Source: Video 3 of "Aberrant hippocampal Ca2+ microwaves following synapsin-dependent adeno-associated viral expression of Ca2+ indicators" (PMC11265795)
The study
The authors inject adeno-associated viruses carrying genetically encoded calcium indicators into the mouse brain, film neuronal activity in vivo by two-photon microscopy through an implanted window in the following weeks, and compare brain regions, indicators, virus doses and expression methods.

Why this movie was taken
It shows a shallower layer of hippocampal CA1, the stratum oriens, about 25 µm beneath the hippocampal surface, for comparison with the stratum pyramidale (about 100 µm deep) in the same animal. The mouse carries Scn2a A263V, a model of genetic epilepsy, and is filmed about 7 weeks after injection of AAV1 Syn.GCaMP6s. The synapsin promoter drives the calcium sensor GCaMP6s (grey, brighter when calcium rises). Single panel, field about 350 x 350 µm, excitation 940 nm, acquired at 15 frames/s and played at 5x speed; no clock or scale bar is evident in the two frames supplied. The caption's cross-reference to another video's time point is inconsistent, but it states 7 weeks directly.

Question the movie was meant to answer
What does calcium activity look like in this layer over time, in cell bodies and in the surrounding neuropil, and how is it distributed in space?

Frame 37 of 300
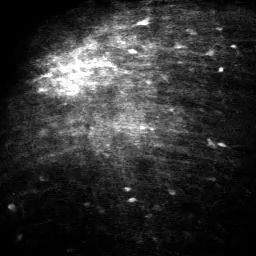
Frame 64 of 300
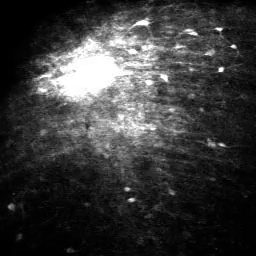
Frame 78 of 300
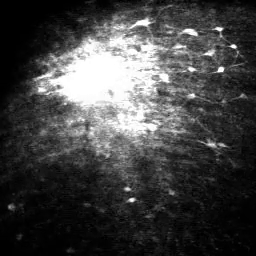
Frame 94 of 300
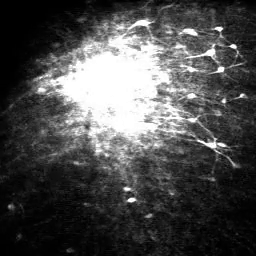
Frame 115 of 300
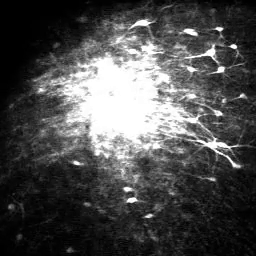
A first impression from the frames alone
The same edge soma brightens in the first event and again when the front returns. Frames: a dim soma at the outer margin brightens with the first focus (about frames 35-112), fades into dim neuropil by about 146-231, then brightens again as the outward front arrives (248-275). It ends as the single bright soma in the remaining edge focus. The notes describe the return as mainly through rested tissue; this cell suggests the path closes on tissue that had already been active and recovered. Inference: this would be re-entry of excitation, with local recovery complete within roughly 100-150 frames. The focus change near frame 236 could affect absolute brightness, but the second rise continues after it.

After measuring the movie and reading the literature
Looping calcium wave returns to its starting edge
In one movie of a slow abnormal calcium wave in mouse hippocampus, the activity takes a curved path and reaches the rim of the patch where it was first seen, so that one nerve cell there brightens twice; whether it is the same wave re-exciting recovered tissue was not tested.

Slow calcium waves appear in hippocampus after strong viral indicator expression. Can such a wave come back to cells it has already excited? The decisive tests are missing: there is no z-stack, no reference colour, no unsaturated signal and no second circuit, and I did not segment the wave as one object. What follows rests on one event and one soma.

That soma, at the tissue edge, keeps its position to within a pixel or two where it can be fitted well. It rises from 156 to 214 grey levels while the first focus burns beside it, falls to 89 by frames 201-210 and reaches 251 by 261-270. In between, the bright zone travels right, down, to the lower left and up the left edge; half-rise runs from frame 193 at y 130 to frame 242 at y 90.

A focus change at frame 236 falls inside the second rise. It is real: the registration border widens and areas not at the front brighten together. Yet soma and surround had climbed since about frame 211, to 137 and 88 by frame 235, and keep rising for about 20 frames after. The shift enlarges and sharpens the second event but does not start it. The late fourfold to sevenfold acceleration of the front is not trustworthy.

Several measurements cut the claim down. The cell is already bright at frame 1. In the first event soma and ring rise in proportion, so firing by the cell itself is less certain than activity around it; late on, the soma stays bright as the ring falls. Both peaks are partly saturated. A second bright edge soma had no first event. Only 8 rim tiles show two peaks, 3 with the second higher, and the old-focus core merely regains its starting level, 146 against a first peak of 246. Most of the upper field dips below its start and recovers after frame 236, which could be drift or depression.

Two of five other movies show compatible returns, neither clean: in Video 5 part of the route is out of view, and in Video 6 two waves merge first. Videos 1, 2 and 4 show no closed loop by one wave.

The paper's Figure 1d already shows the same neurons recruited by successive waves; neither its figures nor the text read describes looping. Circling slow waves are known for spreading depolarization. The curved return to the rim is seen; the same wave re-entering recovered tissue is an inference, and no mechanism was tested. I rate this a modest new case of a known kind.

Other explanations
1. Plane change at frame 236 makes the second rise. For: border shift, simultaneous rises outside the front, front acceleration at that moment. Against: soma and ring climb from about frame 211; top-region steps are 1.1- to 1.5-fold while the ring goes 84 to 216. About 12% as main cause; nearly certain contributor. 
2. Neuropil rather than somatic firing. For: in the first event soma and ring both rise about 40% with unchanged ratio (2.13 to 2.10); at the second peak the excess falls to 55, with clipping. Against: excess rises 87 to 121 in the first event; at the end the soma stays bright while the ring falls 193 to 138. About 30% for at least one of the two rises. 
3. A second wave reaches the rim. For: Fig 1c,d and Video 1 show separate successive waves, and Video 6 a merger. Against: the lit zone looks continuous on frames and by centroid; not tested by segmentation. About 25%. 
4. The fading is axial drift or post-wave depression, and return to starting level is taken for recurrence. For: most of the upper field falls below its frame-1 level and regains it after 236. Likely for the core; about 10% for the rim, where the second level exceeds frame 1 (soma 251 against 156, though clipped). 
5. Two different cells at one position: under 5%, not excluded without a z-stack.

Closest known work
PMC11265795 (source, opened) is nearest: same waves, same cells recruited repeatedly (Fig 1d). Left as new: that within one movie the path curves back to the rim of its own first territory. 
PMC7393358 (passages opened): cortical spreading depolarization; cites circling, spiral and reverberating waves in gyrencephalic cortex (Santos 2014) and circling around infarcts in rodents (cited papers not opened); saw no re-entering waves in its own mice. Same idea of a slow wave and recovering tissue; different event, scale and time course. 
PMC10998915 (passages opened): GCaMP6s virus in dentate gyrus causes seizures; the passages read give no wave path. 
PMC10809036 (seizure wavefronts and terminal spreading waves in two-photon data) and PMC10039524 (spiral waves in disinhibited cortex): search extracts only, not opened.

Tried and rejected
Duplicate frames: none; lateral drift: sub-pixel over 10 frames. Plane change as the sole cause: rejected for the rim, kept for the top and right field and part of the core. Fine-tile count: 173 of 1754 first-event tiles rise again, 23 above their first peak, 116 above start level, but these spread to x 240, so they include the plane shift and are not an area of re-entry. Early-late pattern correlation could not separate plane return from activity: late left-strip frames match the start (0.84-0.86) better than frames 220-234 (0.68-0.70). Not done: segmentation of the wave as one connected object, and a chance test of path curvature. Times are in frames; whether the file keeps every acquired frame was not established.

